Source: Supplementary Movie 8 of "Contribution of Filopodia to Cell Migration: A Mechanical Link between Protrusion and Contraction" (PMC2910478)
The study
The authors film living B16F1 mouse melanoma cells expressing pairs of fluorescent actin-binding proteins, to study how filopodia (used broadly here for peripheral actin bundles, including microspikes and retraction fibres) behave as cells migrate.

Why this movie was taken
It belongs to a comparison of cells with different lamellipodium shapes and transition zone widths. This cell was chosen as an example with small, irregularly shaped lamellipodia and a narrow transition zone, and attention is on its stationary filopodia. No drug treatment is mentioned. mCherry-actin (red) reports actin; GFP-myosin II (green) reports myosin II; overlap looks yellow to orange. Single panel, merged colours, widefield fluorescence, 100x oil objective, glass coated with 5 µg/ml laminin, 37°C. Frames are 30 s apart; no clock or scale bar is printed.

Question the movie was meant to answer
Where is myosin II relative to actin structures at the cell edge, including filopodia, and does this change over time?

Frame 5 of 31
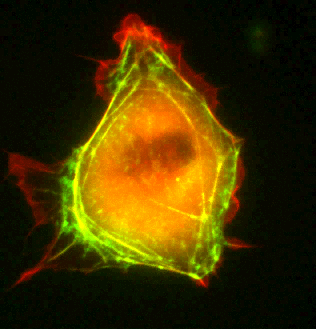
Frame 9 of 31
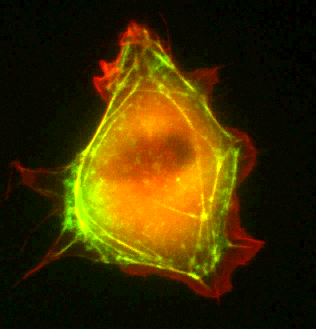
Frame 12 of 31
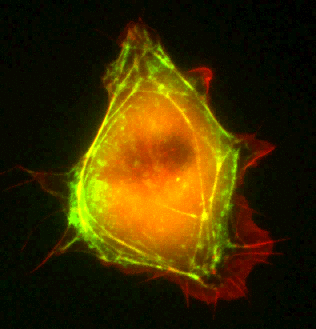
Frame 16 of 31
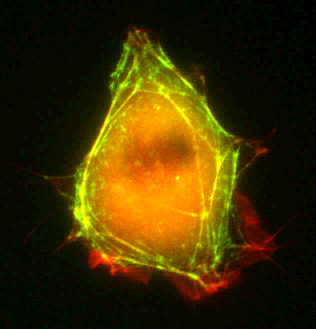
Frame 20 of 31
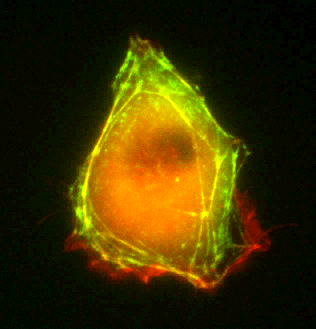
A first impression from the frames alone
Diffuse myosin II surges follow the failure of nearby protrusion in successive regions. Seen: the left flank sheet withdraws over frames 5-9 and the granular myosin II patch beside it peaks around frames 10-12. At the tapered end, sheets fold and fade over frames 8-15 and myosin II peaks around frames 20-22. The lower-left tongue condenses from about frame 24, and flank myosin II rises again toward frame 31. The order repeats, although the delay differs. Inference: loss of a lamellipodium may release local inhibition of RhoA or supply filaments and thus trigger contraction, instead of contraction causing the collapse. Antagonism between Rac and Rho is established in other cells. Focus and thickness affect the haze.

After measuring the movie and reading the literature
Myosin shifts between regions without fixed order
In one melanoma cell the contractile motor myosin II builds up by turns at the lower-left flank and the pointed end, usually near withdrawing protrusions, but it does not reliably start after the protrusion begins to fail.

What cannot be decided comes first. No Rac or Rho sensor, perturbation or volume marker exists here, so the proposed trigger is untested; only timing can be asked, and it is inconsistent.

The surges are real. In this one cell myosin II gathers as a granular patch at the lower-left flank, fades, gathers at the tapered end, fades, and rises again at the flank. In pixels that never saturate, green over red changes from 0.83 to 1.10 to 0.59 to 1.00 at the flank and from 0.63 to 1.13 to 0.79 at the tip, while total green is steady. The regions mirror each other (r = -0.93), though this rests on about 1.3 cycles. The final rise is partly haze or thickness.

The claimed order does not repeat. Of six measurable sector groups, sheet loss clearly precedes the myosin rise in one, the tip. On the left flank myosin rises by frame 3 and 10% of the sheet is lost at frames 5-7; in the second lower-left event it is frame 24 against 28; the upper right is nearly tied. The direction holds across three thresholds and three criteria. The largest sheet, at the lower right, loses 39% with no surge. A sheet also correlates better with myosin one sector away than with its own, so the link is regional, not sharply local.

That myosin peaks after a sheet has been falling is not evidence of a trigger: a motor that sets the rate of withdrawal would do the same (inference).

Other movies do not settle it. In f6 the two ends alternate, and with measuring bands that follow the cell the right end favours the first reader: sheet leads myosin by about three frames (r = -0.94); the left end is weak. My earlier opposite lag in f6 came from fixed windows. My earlier f7 case was also a fixed-window artefact and disappears. In f10 myosin rises both before and during withdrawal. f4 and f5 show no antiphase by halves.

The reading kept is modest: regional cycling in which myosin is high where protrusion is low, in this cell and in f6, without a fixed order. The source paper uses Movie 8 only for myosin on stationary filopodia. Rho activity during retraction (PMC10724141) and alternating melanoma lamellipodia (PMC5436877) are already published; what remains is a direct but single-cell view of myosin doing likewise.

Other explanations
1. Protrusion failure triggers the surge (first reader), as the general rule: about 15%. For: tip in the main movie; f6 right end, strongest at sheet leading by 3 frames (-0.94; G/R -0.86), left end G/R -0.78 at the same lag. Against: 5 of 6 sector groups in the main movie, and the lower-right sheet. f10 is mixed: green 95th percentile rises 95 -> 167 by frame 33, before the front turns back near frame 54, then 157 -> 210 during withdrawal. The tip alone could still follow this rule.

2. Haze, thickness or crowding as the whole explanation: about 12%. For: central red and green rise together late; in f6 fixed windows the left integrated green stays nearly flat to about frame 25 while area falls. Against: G/R changes nearly twofold in unsaturated pixels, visible puncta, body area steady to frame 20.

3. Unrelated slow surges that happen to alternate: about 8%. Sector pairs range from -0.93 to 0.96; about 1.3 cycles in one cell cannot exclude it.

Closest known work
Nearest: PMC10724141 (opened), Nanda et al 2023, A431 cells: Rac high in protrusion, Rho enriched in retraction and depleted in protrusion, with Rac, then Arhgef11/12, then Rho. Same: contractile signalling tied to withdrawal on a scale of minutes. Differs: biosensors, many cells, and Rac activating Rho instead of releasing inhibition.

PMC5436877 (opened): model built on melanoma lines whose competing lamellipodia oscillate out of phase (Park et al 2017), with Rac-Rho antagonism and limited pools. Same: alternating regions in melanoma. Differs: no myosin imaging.

PMC8942371 (opened): high RhoA-GTP precedes retractions in HT1080; actomyosin dynamics not analysed.

Abstracts only: PMC7380942, PMC13279283, PMC7710677.

Left as new: only a direct view of myosin II density alternating between two regions in a B16F1 cell, without a tested cause.

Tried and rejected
- f7 as a myosin-first case: my fixed window let the moving cell body enter it. In a band that follows the front, myosin is flat (about 40-58) and falls late. Withdrawn.
- f10 fixed patch: replaced by a regional measure, which is mixed.
- f6 myosin-leading lag (fixed windows): reversed with co-moving bands. Withdrawn.
- Sector cross-correlation as proof of order: many lags and mismatched sectors do as well.
- Rate of sheet loss vs myosin: best pooled r about 0.3, not above rotations.
- Bleaching: red mean falls about 15%, green does not trend.
- Travelling wave from bottom to left flank (peak frame 2 to 10-11): seen once, no clean continuation.

